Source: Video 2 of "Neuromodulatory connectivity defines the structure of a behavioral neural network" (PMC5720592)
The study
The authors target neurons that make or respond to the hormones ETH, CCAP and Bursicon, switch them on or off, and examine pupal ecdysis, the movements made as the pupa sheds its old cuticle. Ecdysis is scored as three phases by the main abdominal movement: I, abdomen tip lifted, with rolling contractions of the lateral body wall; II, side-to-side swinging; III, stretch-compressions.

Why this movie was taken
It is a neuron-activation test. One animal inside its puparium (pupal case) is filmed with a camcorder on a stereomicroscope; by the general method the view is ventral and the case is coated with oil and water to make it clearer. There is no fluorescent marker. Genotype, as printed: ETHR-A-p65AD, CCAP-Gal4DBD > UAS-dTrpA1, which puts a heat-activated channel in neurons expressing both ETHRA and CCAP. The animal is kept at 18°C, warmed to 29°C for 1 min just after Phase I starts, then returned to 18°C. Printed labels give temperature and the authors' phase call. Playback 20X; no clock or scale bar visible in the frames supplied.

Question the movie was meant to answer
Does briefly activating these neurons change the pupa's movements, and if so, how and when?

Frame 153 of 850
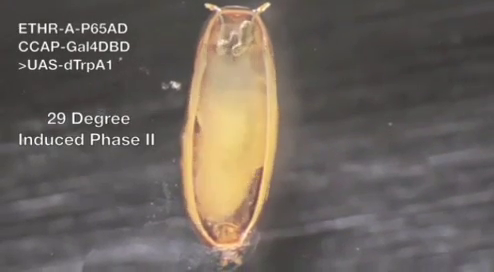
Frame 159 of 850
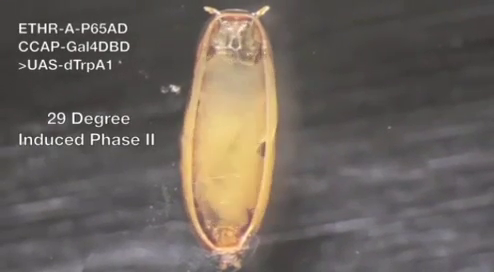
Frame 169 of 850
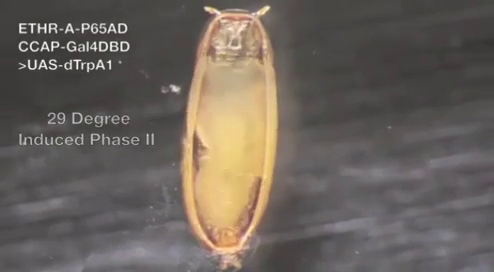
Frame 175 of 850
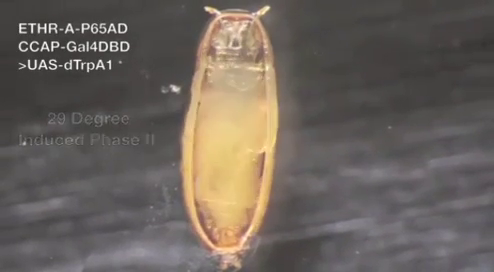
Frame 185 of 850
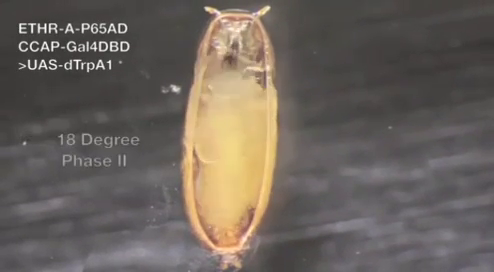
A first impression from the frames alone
Opaque body contents seem to spread forward into the clear thorax and head. Seen: before and during eversion the front third of the body is grey and translucent with the opaque yellow tissue behind it. After eversion, and more so from about 450 on, the thorax and domed head look cream and opaque almost to the front. The earlier notes do not track this. From established work, larval fat body is moved into the head around head eversion. Inference: the same swings that raise blood pressure may carry fat body forward, so inducing Phase II early may also move this tissue early. Changed scattering from overlying wings and legs, or camera exposure, could mimic it.

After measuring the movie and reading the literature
Yellow body contents slowly enter thorax and head
As a fly pupa sheds its old cuticle, its clear front end slowly turns more yellow, probably because larval fat spreads forward; this also happens in pupae that were not artificially activated, and movement of fat cells into the head is already known.

What cannot be tested comes first. The tissue carries no label, there is one pulsed animal, and no temperature-shifted dTrpA1-only movie is supplied. So the identity of the moving material is inferred, and the claim that early activation moves it early is untested.

What is seen is a real but modest colour change. In this pupa the head dome and prothorax become steadily yellower while background, dust and case bottom do not. A low-yellowness contour advances about a tenth of the case along the midline; deeper contours barely shift there. Shoulder spots on the surface end further back, so the colour passes them (one spot matches poorly). It is a shallow spreading gradient rather than opaque tissue filling the head: the dome is no brighter than before eversion, and a grey band remains. It neither starts nor accelerates near frame 450. It was already drifting at nearly the same slope in Phase I, which weakens any tight link to eversion or swings.

Comparison animals mostly agree. By the end of their movies 5 of 6 other everting animals exceed the drift of the two non-everting animals, which stay flat. At a strict matched time only 3 of 6 do, and one animal, whose background shifts, becomes less yellow.

Does swinging drive it? Frame-by-frame steps follow the 25-frame codec refresh, and outside refreshes the correlation with motion is nil. Over whole refresh intervals, gain does correlate with motion in the front zones only (rho 0.61, 26 intervals), but pose and compression could produce that. The mechanism stays open.

Does the pulse matter? The pulsed animal gained more after eversion than the three usable controls (21.6% of range against 10-13%). Unknown frame rates narrow the gap, and one animal under different conditions cannot establish a difference.

The best explanation is ordinary redistribution of dissociating fat body. Limbs, retraction of the body front and clearing of old cuticle may add to the impression; other yellow contents are not excluded. The source paper's figure for this experiment, 1C, plots only phase durations, and no text found reports tissue position. PMC6113741 already states that pupal fat-body cells redistribute into the head, and reports that this needs fat-cell myosin rather than passive contraction. PMC8331185 describes swings pushing haemolymph forward. The phenomenon is therefore known; only its timing relative to ETHRA/CCAP activation is left, and needs labelled fat cells and replicated controls.

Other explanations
1. Camera or codec as cause of the net change: about 5%. Against: refresh-frame series rises while background, dust and case do not. The fine steps ARE codec: +0.052 falls near refreshes, -0.012 elsewhere.
2. Overlying legs and wings: 10% as main cause; may add brightness. For: they lie ventrally over the thorax. Against: where they spread over the abdomen, saturation falls; the dome yellows too. The mapping is inference.
3. Body-front retraction and clearing of old cuticle or fluid: likely contributes to the impression and to the luminance dip and recovery; 10% as the whole. Against: the drift starts before eversion and continues long after.
4. Other yellow contents (gut, haemolymph) or colour change in place: about 15-20%. Not excluded without a label.
5. Mechanism, swings pumping versus active fat-cell migration: undecided. For pumping: gain per 25-frame interval correlates with body motion in the front zones (rho 0.61, p=0.001, 26 intervals) and not in thorax, case, background or dust; pose and compression could also cause this. Against: same slope in Phase I; frame-level correlation vanishes outside refreshes (r=0.02, p=0.33); PMC6113741 reports a fat-cell myosin requirement.

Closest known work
Nearest opened: PMC6113741 (Franz et al. 2018). Same: in early pupae fat body dissociates into single cells that redistribute, some into the anterior head capsule; it cites Bond 2011 and Cherbas 2003 for abdominal contractions as driver, and finds that dominant-negative myosin in fat cells blocks it. Differs: labelled cells, no ecdysis-neuron activation, no minute-scale link to the phases. Left as new: only the untested question of whether ETHRA/CCAP activation shifts its timing.
PMC8331185 (opened): swings push haemolymph forward and evert the head; no fat position found.
PMC8464599 (opened) and PMC10451713 (opened): fat-body dissociation; no head entry in passages read.
Bond 2011 and Cherbas 2003 were not found in the searches and not read.

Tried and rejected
- Corrected from my first draft: I had said the pulsed animal gains no more than controls, using wrong differences. It gains somewhat more than the three usable controls; one animal cannot establish a difference.
- Swing-locked steps: r=0.37 on smoothed data, r=0.22 after removing six refresh frames, r=0.02 after removing all. The interval-level test is positive (rho 0.61). Left open.
- Onset near frame 450: not found.
- Global colour drift: rejected.
- Measurements against: v9 non-CCAP/ETHRA>Kir falls; v8 ETHRB gains only 0.002 and v9 control -0.033 at the matched time; Phase I slope equals later slope.
- Fixed strips in other movies cross bubbles, glints and limbs; only direction is trusted.
- Could not be run: labelled fat body, dTrpA1-only animals, replicate pulses.

